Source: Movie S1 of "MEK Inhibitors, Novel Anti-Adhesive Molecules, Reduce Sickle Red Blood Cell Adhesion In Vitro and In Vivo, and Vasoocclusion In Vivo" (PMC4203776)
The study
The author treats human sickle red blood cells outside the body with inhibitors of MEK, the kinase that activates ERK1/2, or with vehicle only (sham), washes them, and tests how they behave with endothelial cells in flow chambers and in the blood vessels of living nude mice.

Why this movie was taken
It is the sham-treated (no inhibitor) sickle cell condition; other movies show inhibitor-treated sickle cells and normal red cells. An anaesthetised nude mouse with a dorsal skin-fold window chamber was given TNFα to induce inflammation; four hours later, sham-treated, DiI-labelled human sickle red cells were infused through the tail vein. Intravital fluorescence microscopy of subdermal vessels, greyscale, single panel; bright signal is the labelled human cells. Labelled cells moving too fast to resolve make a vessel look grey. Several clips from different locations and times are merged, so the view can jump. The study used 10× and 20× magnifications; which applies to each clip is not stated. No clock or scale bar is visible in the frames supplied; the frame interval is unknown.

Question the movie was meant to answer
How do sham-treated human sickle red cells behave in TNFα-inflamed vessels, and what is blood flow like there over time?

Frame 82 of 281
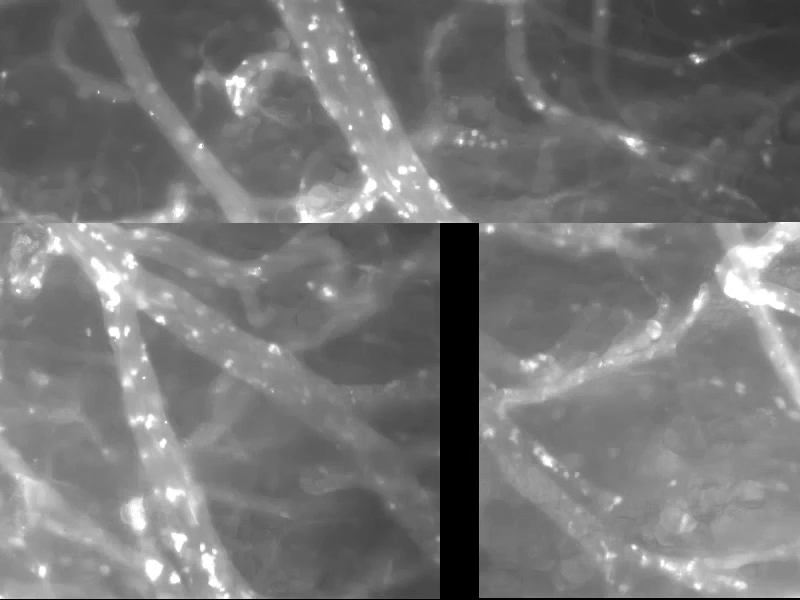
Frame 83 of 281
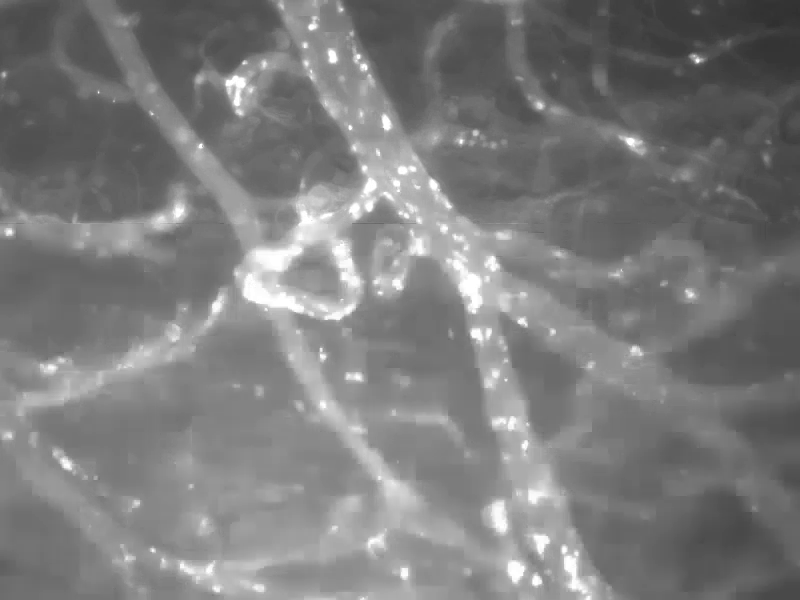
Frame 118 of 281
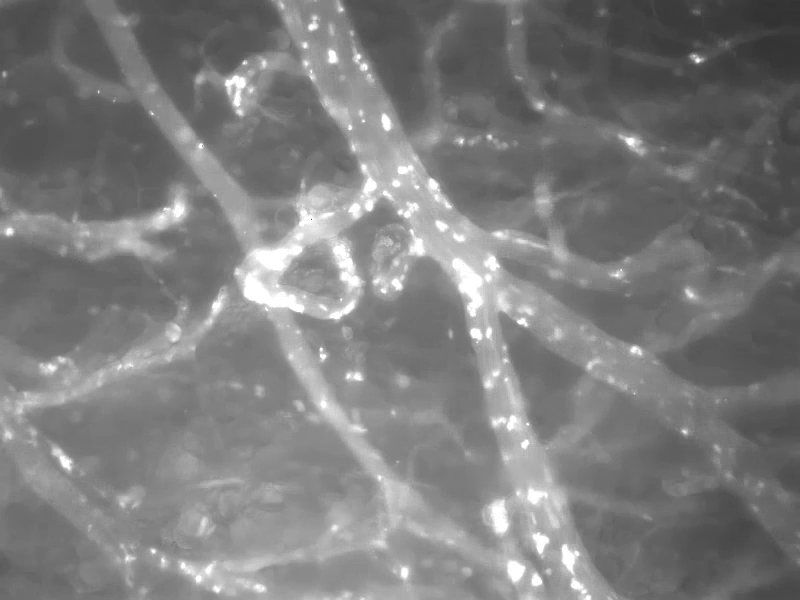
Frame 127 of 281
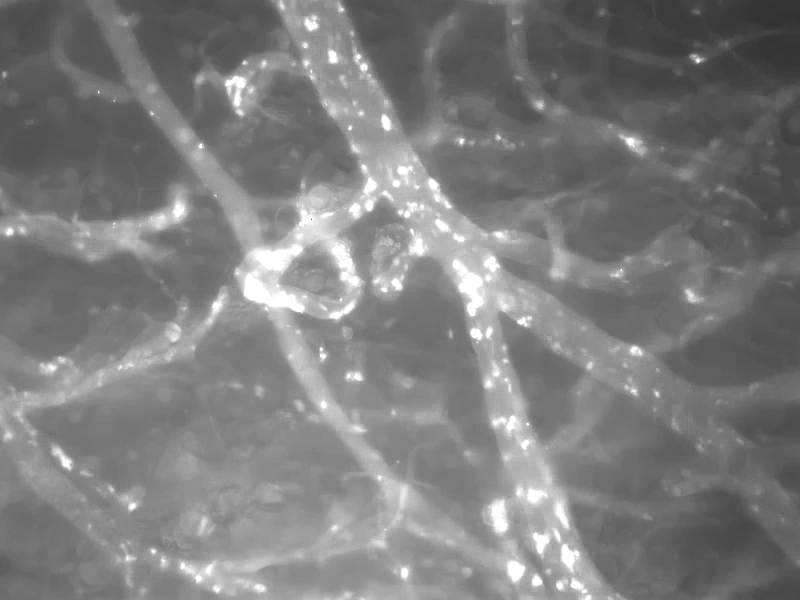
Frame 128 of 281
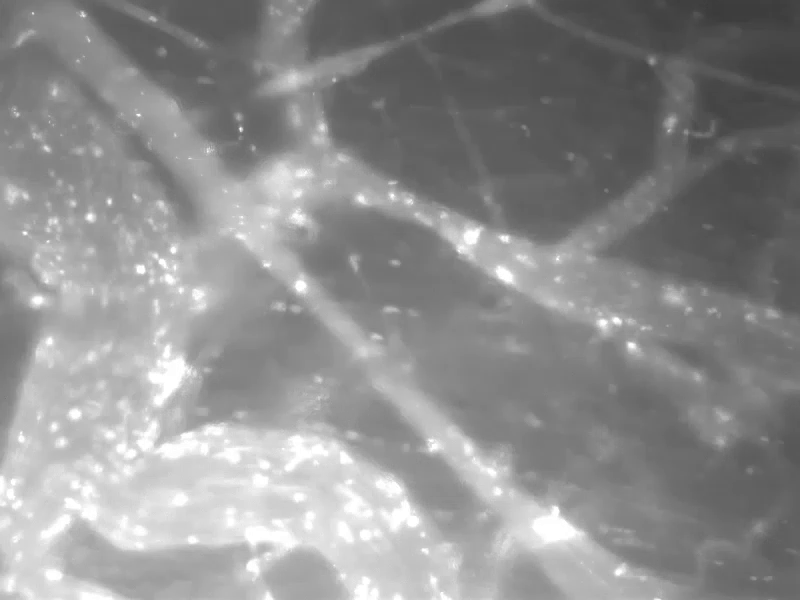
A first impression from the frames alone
A long column of sickle cells enters quickly, halts at the crossing and shortens from the rear. Smaller groups passed this crossing earlier (about 72-87 and 91-97). The long column runs in near frame 106, its front stops, its rear closes up, and no later group passes before the clip ends. This is the nearest the movie comes to showing an obstruction form. The earlier groups show the vessel was passable, so column length, packing or a newly sticky or narrowed site may decide whether a group gets through. Pressure from the crossing vessel is another possible cause. A pause in supply or a shift in focus cannot be excluded.

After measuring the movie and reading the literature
Sickle-cell column brakes in one branch, creeps on
In one filmed event, a dense train of labelled sickle cells shot into a small vessel branch, slowed more than tenfold within a few frames, and then crept on through the crossing instead of jamming; whether the cells blocked the branch or the blood supply to it simply fell could not be decided.

The cause could not be settled: no plasma tracer, no diameter reading, and only 17 frames follow the event. What is seen is one column, in one branch of one field, that slows suddenly and then creeps.

A variance map exposes a small feeder that forks left and right; the left branch runs to the crossing. A heavy column appears at frame 104 and turns left at 105. Its centroid advances 26-45 pixels per frame up to frame 109 and 0-3 from 111 to 114. It then continues at about 3 per frame to 127. The rear catches up with the front, by roughly 60 pixels against 30, but signal also passes beyond the crossing, so this is neither a halt nor pure shortening. Of seven labelled passages into this branch, two slowed at the crossing: this column and one smaller group at 77-81. Length alone therefore does not decide passage.

For a rise in resistance within the branch: faint upstream material in the same branch also creeps, while the main vein and a nearby arteriole keep their speeds. During the earlier slowing both strong feeder pulses went right, and none of 13 usable frames showed labelled entry to the left.

Against it: if the column blocked the left branch, labelled cells should have turned right. After the brake, 0 of 18 frames show clear right-branch traffic, and the feeder shows only two weak frames. A closer look finds faint feeder pulses at 108, 111, 113-115 and 123, above the off-vessel null, with only marginal right-branch values. The group at 44-46 also gave no left-branch signal without any recorded slowing, so right-only traffic is not specific. A fall in feeder supply, or vasomotion, is therefore almost as likely (40%) as raised branch resistance (45%). The test is itself weak, because the right branch had been quiet since 92 and absent label is not absent flow. That sickle cells cause the slowing is untested.

Movies S2 and S3 gave no matching event in eight sampled vessels, which is not a fair negative.

The source paper already reports occlusion at junctions and 'intermittent vasoocclusion', and Figures 3 and 4 were viewed. The nearest other opened study, PMC3541382, describes slowed cells, obstruction and reversed flow in the same kind of window. What remains new is one frame-by-frame trace, a modest addition. A longer record with a plasma tracer and diameters would decide between a blocked branch and a fall in supply.

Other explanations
1. Fall in feeder supply or arteriolar vasomotion, the column a passive marker: about 40%, raised after the last two tests. For: feeder and right branch are almost free of clear labelled traffic after the brake. Against: weak single-frame feeder pulses persist to 115 and at 123; the right branch had already been quiet since 92, before the fast column came through, and a 12-13-frame feeder gap also occurs at 75-87 and 91-104, so absent label is not absent flow; in the earlier slowing the feeder and right branch ran normally. 2. Wider lumen, back-pressure or geometry at the junction: about 10%. For: both slowings sit at the crossing. Against: upstream material slows too, and other groups crossed at tens of px/frame. 3. Permanent plug formed by this column: about 3%. Against: it advances to the last frame. 4. Focus shift or video artefact: about 2%. Against: neighbouring vessels run on and tracked signal is roughly conserved while moving.

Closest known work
NEAREST OPENED: PMC3541382 (passages): human sickle cells in a mouse skin window with tumour; microcapillary obstruction, reduced velocity through partly obstructed vessels, stasis and reversed flow in a patent segment. Same: labelled human sickle cells, window chamber, slowing and occlusion. Differs: tumour vessels, no single column tracked in the passages read. LEFT AS NEW: only a frame-by-frame trace of one column braking and creeping, in one branch. PMC4203776 (source, passages opened): intermittent occlusion and slow/no-flow counts, no tracked event. PMC4338063 (opened): sickle mice, dorsal chamber, venule stasis scored as no flow at 1 h. PMC13351919 (opened): single red cells linger at bifurcations in hamster chambers, rigid cells less; not sickle, not columns. Abstract only: PMC12340613 (transient capillary stalls, mouse cortex) and PMC6345695 (rhythmic arteriole diameter changes, hamster chamber; relevant to the supply rival).

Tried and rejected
Lasting arrest: rejected, centroid advances about 3 px/frame. Pure shortening from the rear: rejected, signal moves past the crossing. Length as the deciding factor: not supported, 1 smaller group also slowed. General drop in flow: rejected by main-vein and arteriole speeds. Diversion to the right branch after the brake: tested and not found (0 of 18 frames; marginal only). Diversion in the earlier slowing: weakened, because the group at 44-46 also gave no left-branch signal. Looped or frozen video: rejected by frame similarity. Right side-branch speed at 77-92 (+6) not used, probably contaminated by the passing group. Threshold length at 117-124 not used. Absolute speed and vessel diameter not estimated.

